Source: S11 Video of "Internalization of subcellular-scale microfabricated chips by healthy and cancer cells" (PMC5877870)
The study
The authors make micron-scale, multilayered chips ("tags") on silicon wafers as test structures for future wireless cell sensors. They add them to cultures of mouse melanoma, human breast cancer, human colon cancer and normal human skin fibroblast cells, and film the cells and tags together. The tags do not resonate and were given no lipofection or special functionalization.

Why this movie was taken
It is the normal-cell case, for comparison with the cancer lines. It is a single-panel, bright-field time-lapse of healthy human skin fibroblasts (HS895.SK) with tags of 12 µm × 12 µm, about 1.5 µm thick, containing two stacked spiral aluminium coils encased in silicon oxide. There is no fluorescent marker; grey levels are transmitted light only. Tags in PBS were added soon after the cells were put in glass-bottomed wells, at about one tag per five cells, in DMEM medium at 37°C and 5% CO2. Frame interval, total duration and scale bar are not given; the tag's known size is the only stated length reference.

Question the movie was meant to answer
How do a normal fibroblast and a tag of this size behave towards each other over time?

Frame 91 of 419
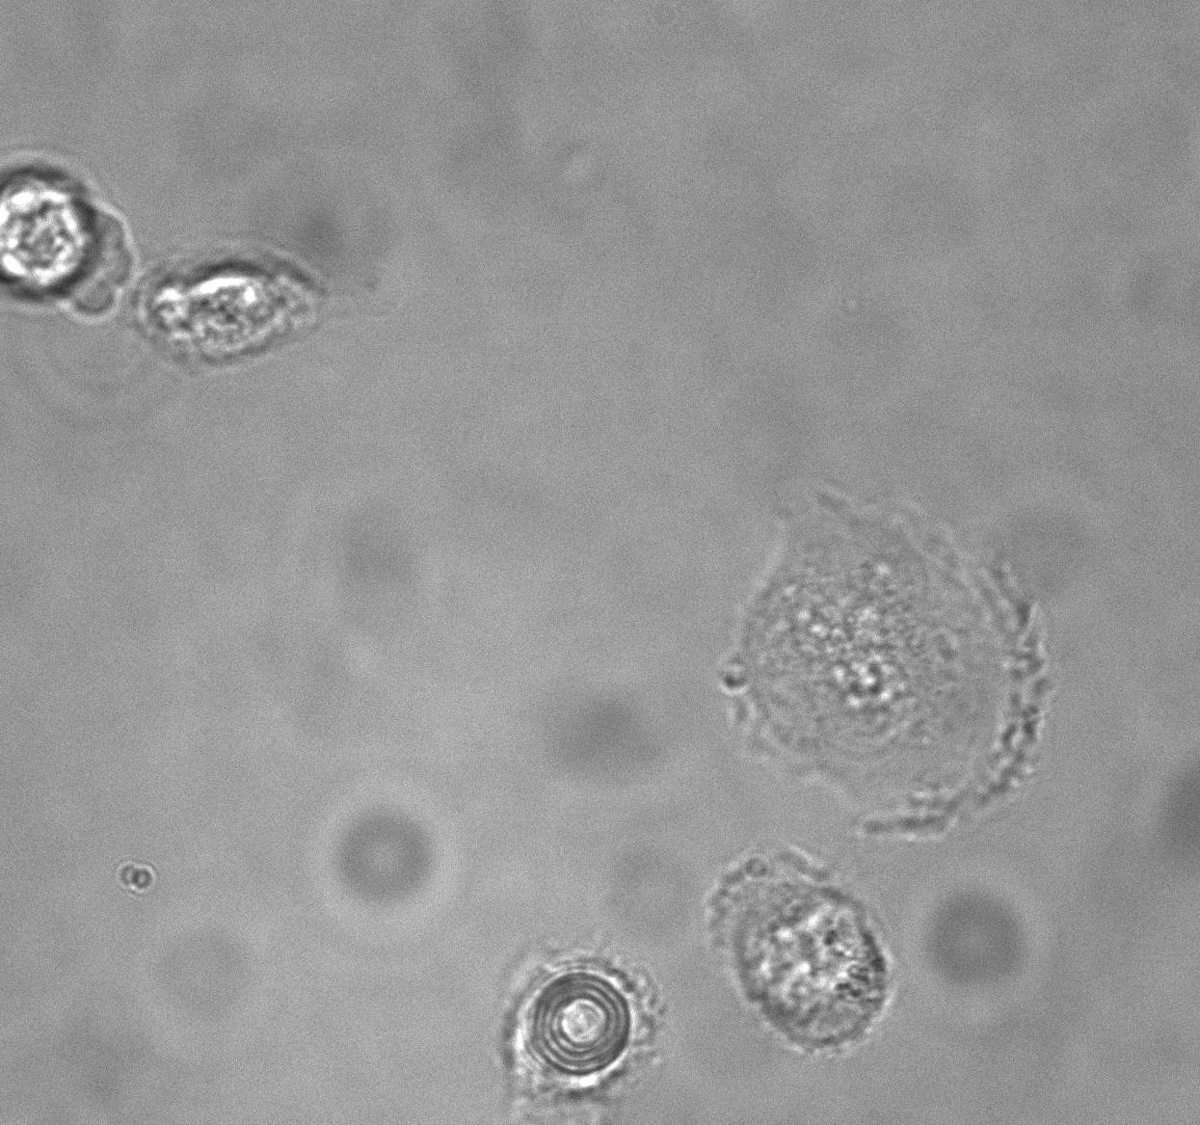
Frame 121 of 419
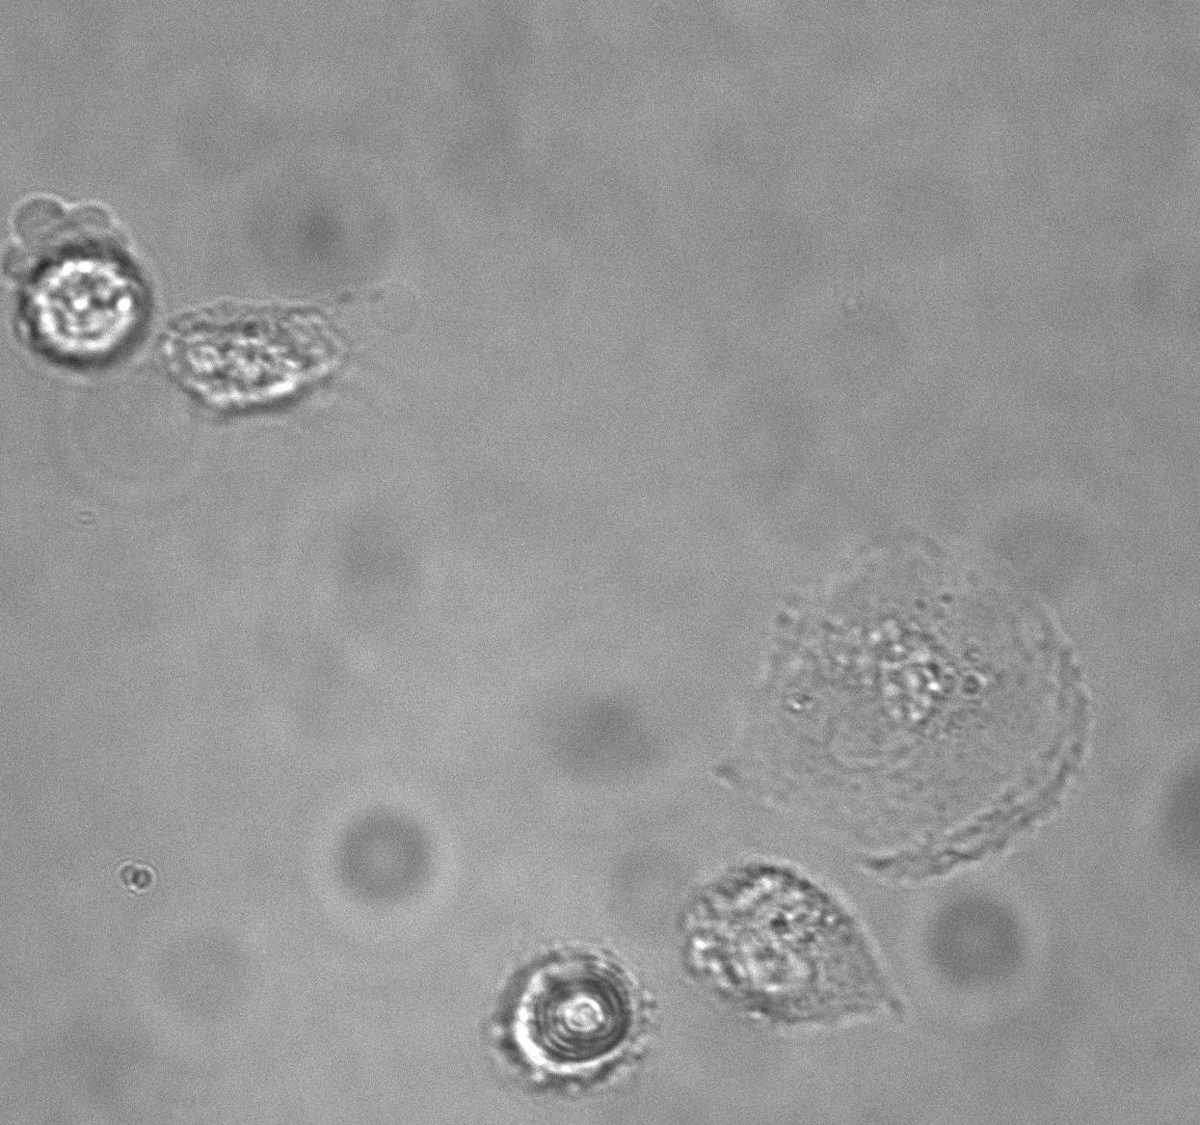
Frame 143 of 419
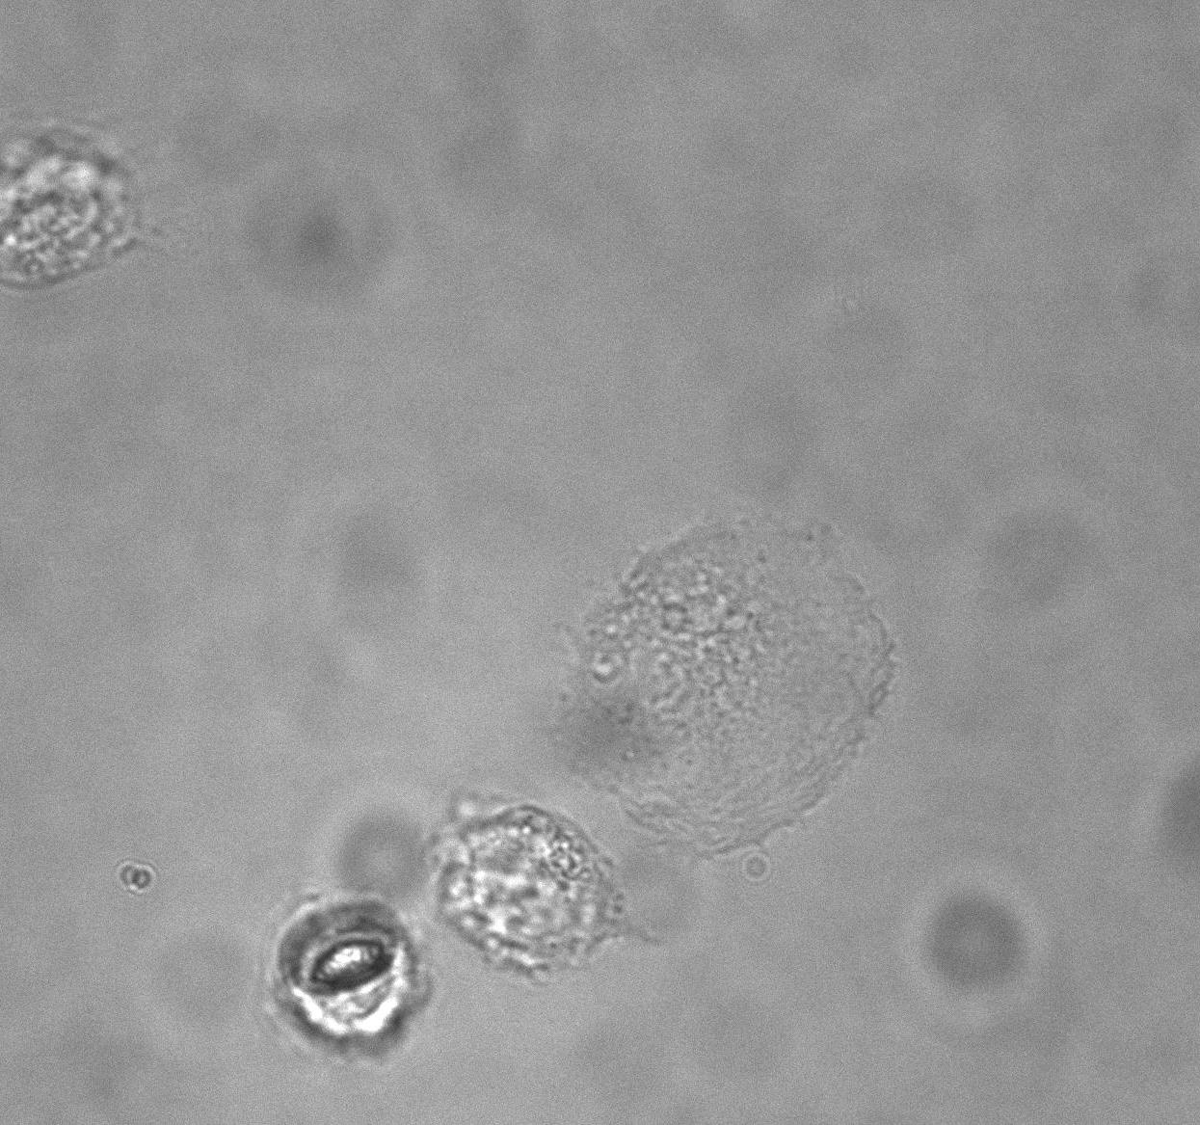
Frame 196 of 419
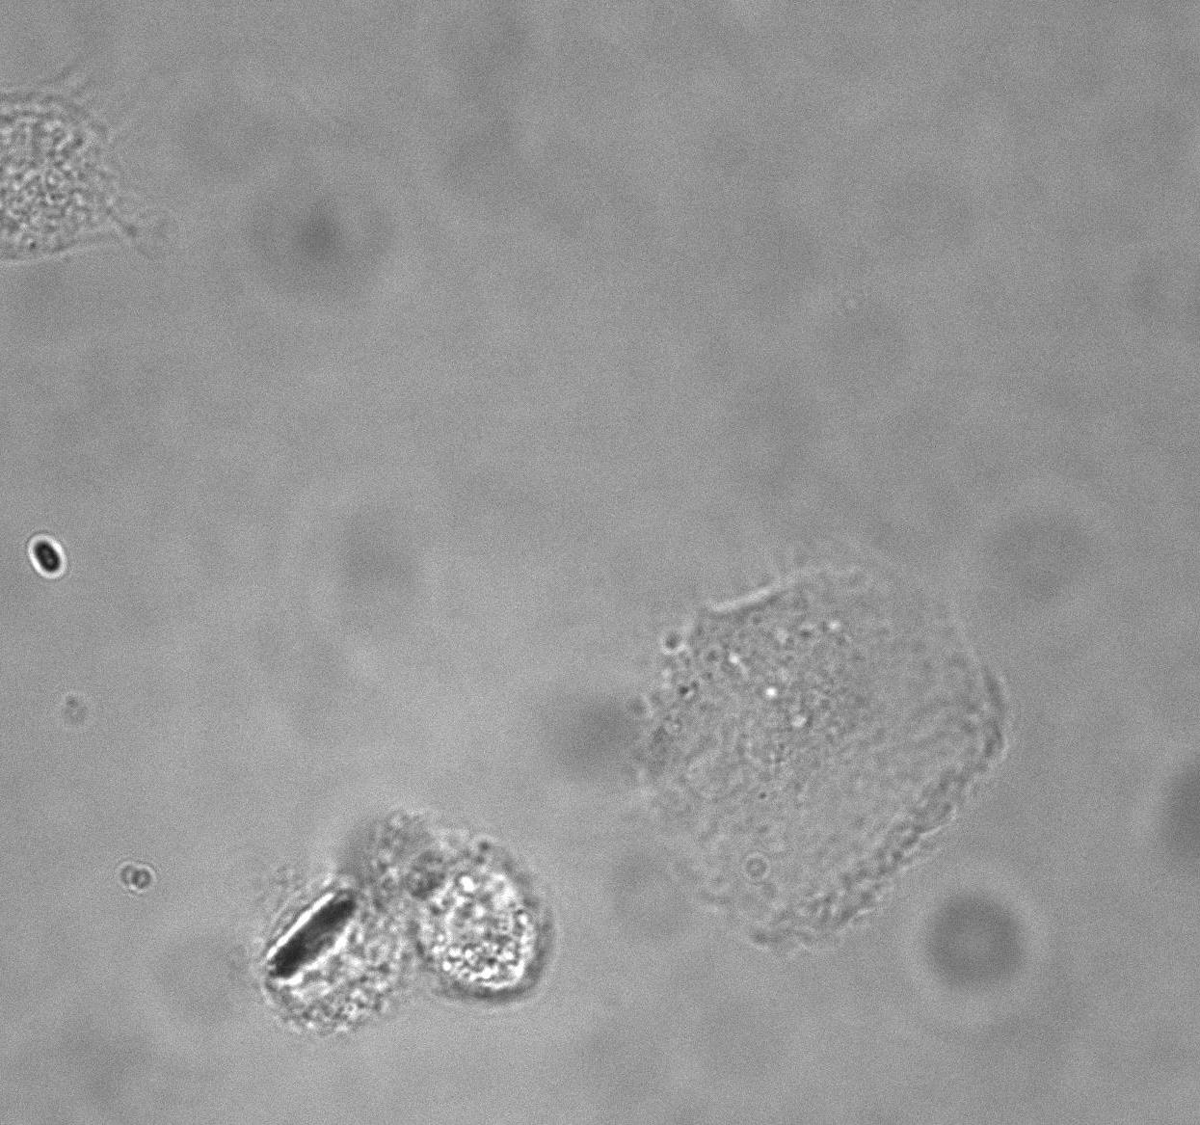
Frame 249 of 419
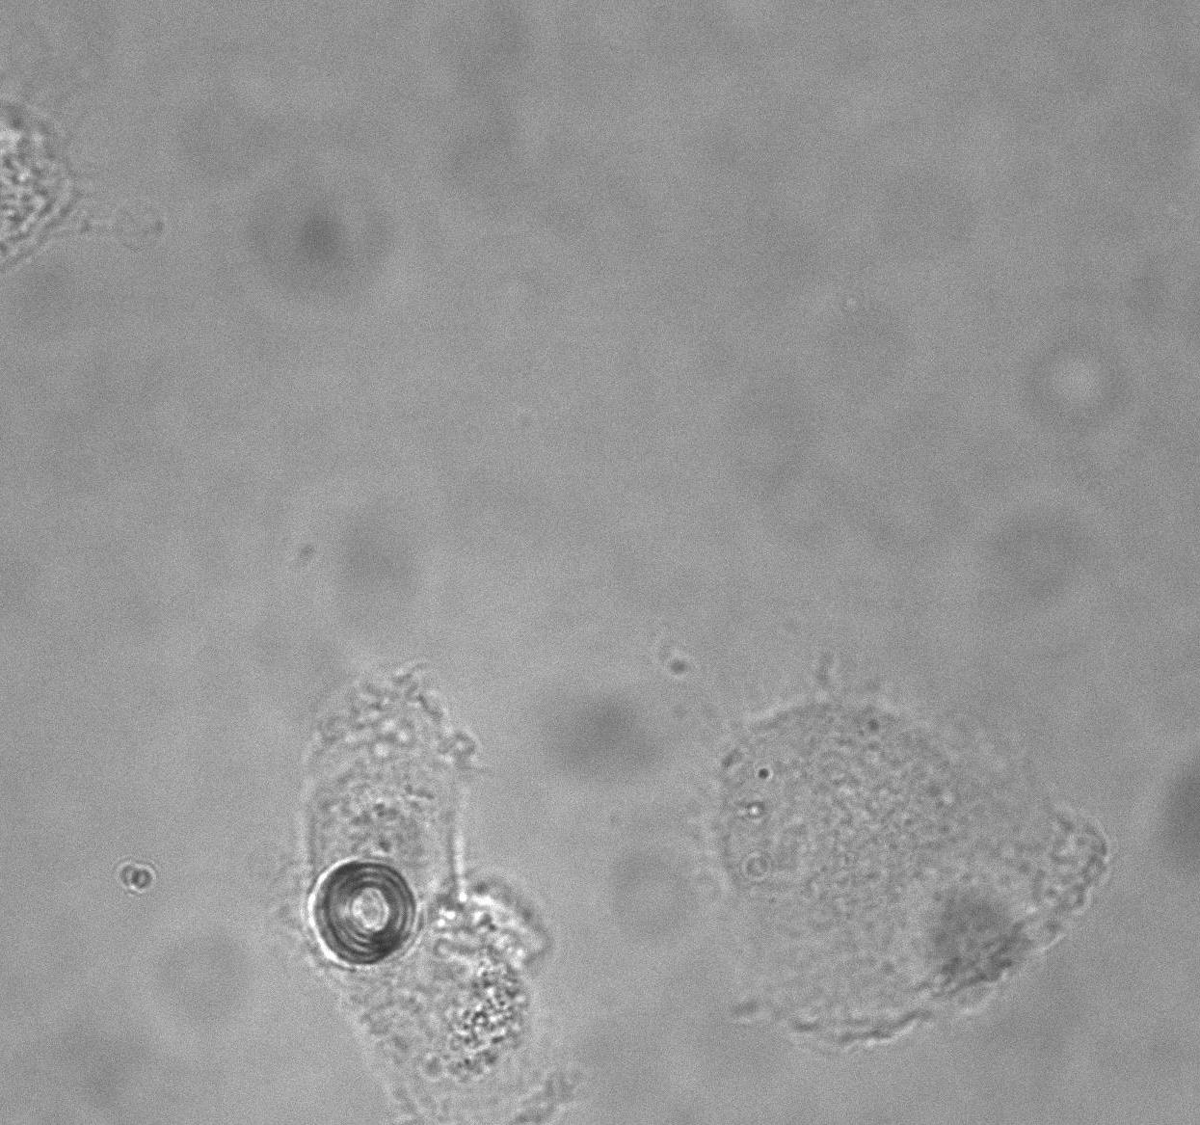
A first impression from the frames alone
Plate stands on edge when the cell rounds and lies flat again after it spreads. Seen: the plate is face-on while the cell has a low skirt (44-121), upright inside a compact bright outline (about 146-215), then face-on within a few frames of a new front (224-239) and thereafter while spread. Inference: plate angle may report cell height or cortical tension. A confound is that the plate tips flat while a thick neighbour presses on it, and it stays upright for a time after the relaxation near 190.

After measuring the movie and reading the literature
Chip stands up in rounded cells, lies flat later
In one filmed skin cell a stiff micro-chip slowly tipped onto its edge as the cell rounded and fell flat as it spread, with similar sequences in two other cells, but the angle follows cell shape only loosely and the cause was not tested.

What is missing comes first. Cell height and cortical tension were never measured, bright field cannot say whether the chip is inside or attached, and no set of isolated cells was available. The proposed use of the chip as a gauge of height or tension is therefore untested.

The observation is real in one fibroblast. Fitted ellipse ratios fall from 0.97 at frame 44 to 0.82 at 118 and 0.59 at 140, lie at 0.28-0.33 from 186 to 222, and return to 0.83 at 229. The rise is slow and the fall takes about five frames. A stage jump at frames 142-143 interrupts the rise; the chip looks alike on both sides, though a time gap is possible. An earlier fall happens at frames 6-7.

Two of four other movies show the same kind of sequence by eye: a dividing melanoma cell in S5 and a fibroblast in S12. Counting S11, three of three followed cells held the chip steep in some compact phase and flat after later spreading. Chips without a cell stayed flat in sampled S6 frames. The simplest inference is geometric: a thin cell cannot hold a 12 um plate upright, while a tall rounded one can. The paper's confocal stack of a melanoma cell with a vertical tag fits this.

The coupling is loose in all three cells. In S11 the rounded rim vanishes at 188-194 but the chip stays on edge for about 30 more frames. In S5 it turns on edge before the cell fully rounds, and in S12 it lies close to face-on in a round cell at frame 80. S8 has an edge-on chip in a packed sheet in all sampled frames from 80 to 285, S6 has an oblique chip beside a spread cell, and a second S12 chip stands on edge beside a spread cell at frame 65. Neighbours touch at most transitions; only one of three rises, that in S11, clearly began without contact. The S11 fall coincides with both a new front and a neighbour pressing on the chip.

The source paper prints this cell to 4 h, tilted, flat, then tilting again, without comment, and an upright-to-flat pair in melanoma. A laser-particle paper says orientation varies randomly inside cells. What remains new is the timed full cycle and its delay in one cell. I judge it a real, largely expected consequence of cell shape. The deciding test is confocal reflection of chips in isolated cells gently rounded and allowed to respread.

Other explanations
Neighbour contact as main driver (about 15%). For: a thick neighbour lies against and over the tag at 212-228 as it falls; a neighbour or sister is also in contact in S5 at 145-148 and in S12 at 25-36 and 84-92. Against: of 3 rises seen (S11 108-156, S5 142-151, S12 80-84), 1 (S11) began with a visible gap to the neighbour. So contact is excluded for only one rise and not for the S11 fall.
Righting of the plate during engulfment (about 15%). For: the paper calls this an internalization event. Not testable in bright field. Against: S12 is captioned as after internalization, and the plate still turns.
Largely random rotation or handling by cell edges (about 9%). For: S6 plate oblique at the side of a spread cell, frames 200-250; S8 plate edge-on in every sampled frame from 80 to 285 in a packed sheet; a second S12 tag turned on edge at frame 65 beside a spread cell. Against: similar order in 3 cells.
Focus or stage artefact (about 1%): the coil pattern itself foreshortens, and the tag is alike across the jump.

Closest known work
Nearest, opened: PMC5877870 (source). Same cells and tags; prints this cell tilted, flat and tilting again, an upright-to-flat pair in melanoma, and a vertical tag by confocal. It does not tie angle to cell shape. PMC7835369 (opened by keyword; only one abstract passage returned): says the orientation of microlaser particles 'varies randomly inside cells'; no link to rounding in that passage. PMC7279308 and PMC8446022 (search abstracts only, not opened): chips internalized by cells; nothing on angle versus shape in the portions seen. Left as new: the timed full cycle in one cell and the observation that the angle lags or leads shape. Five searches of an open subset are not proof of absence.

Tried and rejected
Automatic threshold tracking of the tag failed: it merged rim and tag and lost the tag at the stage jump; replaced by seeded ellipse fits, with bad fits named and not used. Whole-image frame differences missed the 142-143 jump, which background-subtracted registration found. Bright/dark pixel counts are only a rough stand-in for rounding. Tension reading dropped: nothing measures it. Ratios were not fitted in S5, S6, S8 or S12; those are visual readings. My first submission gave overlapping probabilities and too high a weight to geometry; both are corrected.

